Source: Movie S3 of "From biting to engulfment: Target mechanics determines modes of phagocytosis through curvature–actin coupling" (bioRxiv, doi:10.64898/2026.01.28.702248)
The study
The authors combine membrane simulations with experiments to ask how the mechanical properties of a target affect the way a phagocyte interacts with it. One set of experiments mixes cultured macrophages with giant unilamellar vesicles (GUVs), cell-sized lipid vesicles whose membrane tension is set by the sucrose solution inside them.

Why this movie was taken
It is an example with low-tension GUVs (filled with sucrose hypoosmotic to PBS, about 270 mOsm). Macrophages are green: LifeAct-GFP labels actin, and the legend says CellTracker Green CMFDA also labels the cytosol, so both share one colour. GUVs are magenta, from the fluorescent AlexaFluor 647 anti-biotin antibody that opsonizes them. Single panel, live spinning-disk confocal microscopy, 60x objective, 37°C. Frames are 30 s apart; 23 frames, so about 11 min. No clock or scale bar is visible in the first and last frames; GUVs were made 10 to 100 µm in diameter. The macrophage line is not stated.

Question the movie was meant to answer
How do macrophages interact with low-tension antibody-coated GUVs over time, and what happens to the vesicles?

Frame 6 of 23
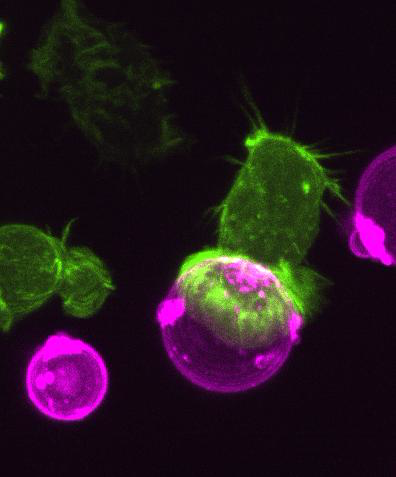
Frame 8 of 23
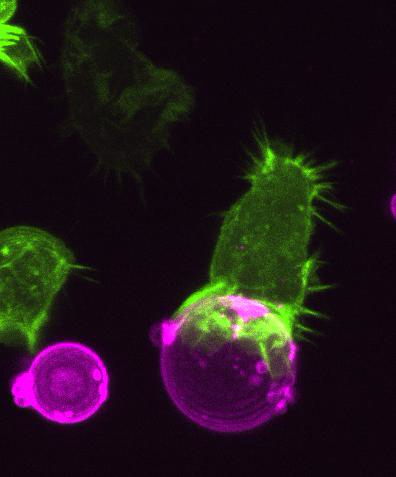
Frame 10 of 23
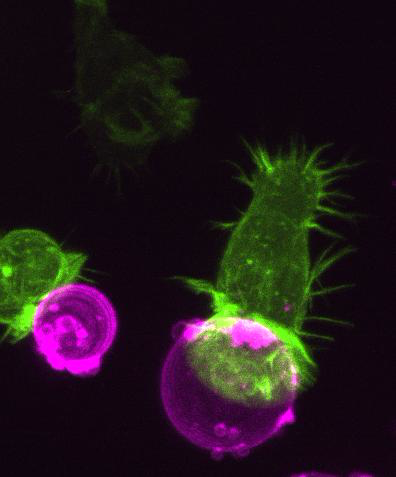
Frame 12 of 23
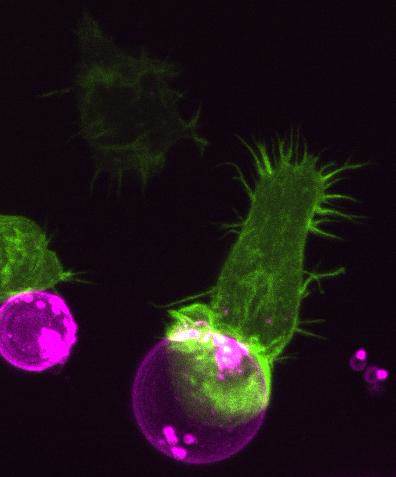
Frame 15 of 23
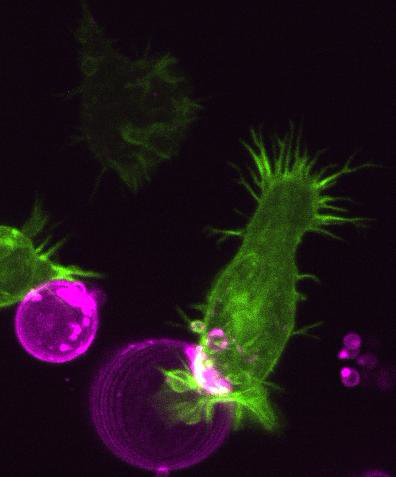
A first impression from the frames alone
A small attached vesicle may be engulfed whole, with a transient actin coat, by the same cell that fails to close a cup on the large GUV. Seen: a small round vesicle hangs from the shoulder patch (frames 8 and 10). A ruffle folds over it as a lens-shaped pocket (11-12). A round profile with overlapping opsonin and LifeAct/CellTracker signal follows (14). By 15-16 a mainly opsonin-lined ring lies further inside the cell profile. Known: small phagosomes often carry actin briefly and shed it after closure. Inference: the order hang, fold, coat, uncoat would be ordinary phagocytosis of a satellite vesicle, not tearing of the parent membrane. Whole engulfment and apparent nibbling could then coexist in one cell, chosen by target size rather than tension. Identity across 30 s gaps is not certain, and frame 15 shows a second small ring at the cell edge.

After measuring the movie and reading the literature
A vesicle swallowed whole may pass for a bite
In one movie, a macrophage that does not enclose a large soft vesicle seems to take in a small vesicle that was hanging from it, which cautions that some 'bites' may be small neighbours, although neither sealing inside the cell nor separation from the large vesicle could be tested.

A macrophage pushes on a large, soft, antibody-coated vesicle and does not enclose it in 23 frames. The first reader proposed that the same cell meanwhile swallows a small vesicle hanging on the large one. What matters most cannot be tested here: whether the small vesicle was sealed inside, or cut from its parent. Opsonin never falls to background between the two in six of six frames.

The hanging vesicle is real. In frames 8 and 10 a hollow ring about 18-20 px across hangs from the opsonin patch without green. A ruffle folds over the patch, and a ring of the same size lies beneath it from frame 12 and within the cell outline from frame 15. This is one event in one cell, with identity lost in frames 9 and 11.

The transient coat is weaker than described. Frames 12-13 are unreadable because the ruffle overlaps. Frame 14 is borderline (chance 0.03-0.04), and frames 15-18 show no coat. A second, smaller ring has a clear green rim in frame 15: none of 594 circles matched for the cell edge is as bright relative to the cell body. It is not convincing in frames 14, 16 or 17, and could be an open cup. A hollow shadow inside the cell appears at frame 16 but not 15 or 17.

Two controls help. Hanging vesicles are present from frame 1 on both large GUVs inspected, one with no visible macrophage contact in frames 1-5, so such vesicles can precede this cell's action. And two of two whole GUV engulfments in Movie S2 gain and then lose green by the same measure, so the method sees real uptake. A clean repeat with a small vesicle was found in neither of the two other movies.

Size as the chooser is untested. An intermediate GUV also stays out, and size and tension vary together.

Fig 7B's last panel prints the rings, unmarked, under pushing and trogocytosis. I found no discussion of satellites in the text searched. The group's earlier paper sorted GUVs by size to avoid confounding small vesicles, so the concern is known; a filmed candidate is what remains.

My reading: uptake of a pre-existing satellite, sealed or tethered, 55%; true biting 25%; projection 20%. Original z-slices are the cheapest first test, then size-sorted GUVs with a lumen dye and a late outside-only antibody.

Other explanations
(a) True trogocytosis, a piece of parent membrane pulled off and resealed: about 25%. For: the authors' label, opsonin continuity, the group's earlier lipid and antibody co-transfer. Against: a vesicle of that size was already hanging there.
(b) Projection, the ring lies on or under the cell and never enters: about 20%. For: likely z-projection, no interior shadow at frames 15 and 17. Against: shadow at frame 16 (chance 0.026), one test among five.
(c) Tethered uptake is part of the 55%, and cannot be separated from sealed uptake.
(d) Mistaken identity: the ring in frame 14 may be another satellite. This changes the track more than the biology.
(e) The green is only overlapping ruffle: explains frames 12-13 fully and possibly frame 14; less well the small ring in frame 15, though an open cup there is not excluded.

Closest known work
Nearest, PMC12716991 (opened; Cornell 2025, overlapping authors): same macrophage-GUV assay; low tension gives trogocytosis. It size-sorted GUVs 'to avoid the confounding effects of small vesicles formed at the same time' and found lipid and antibody together in bites, which whole satellite uptake would also give (inference). The general confound is thus known. Left as new: one filmed candidate of an attached satellite being taken up during an apparent pushing-and-biting episode.
PMC3022012 (opened): RAW macrophages take antibody-rich puncta from B cells, favoured by pre-formed uropods; says trogocytosis and phagocytosis can coexist. Differs: cells, not GUVs.
PMC7744523 (opened): F-actin disappears from phagosomes after internalization in HL60 macrophages; complement, not antibody.
PMC11596049 (abstract only): coated and uncoated beads engulfed as clusters.

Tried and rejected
Neck test: no separation in 6 of 6 frames, cannot decide. Interior-only null for the small ring: unfair at the cell edge, replaced. Interior shadow claimed from a check: those fits at frames 16 and 18 were pulled by beads; the retest supports only frame 16. Frame-10 ratio 1.38 sits on near-zero green (12 vs 9), noise or ruffle tip. Small S2 vesicle as a repeat: rejected, track not secure. S4 puncta: total 70-100, green-free 67 in frame 1 falling to 36-53; consistent with sweeping, but occlusion and a crude threshold would do the same. Micrometre sizes not given: printed bar, optics and stated GUV sizes do not agree easily.

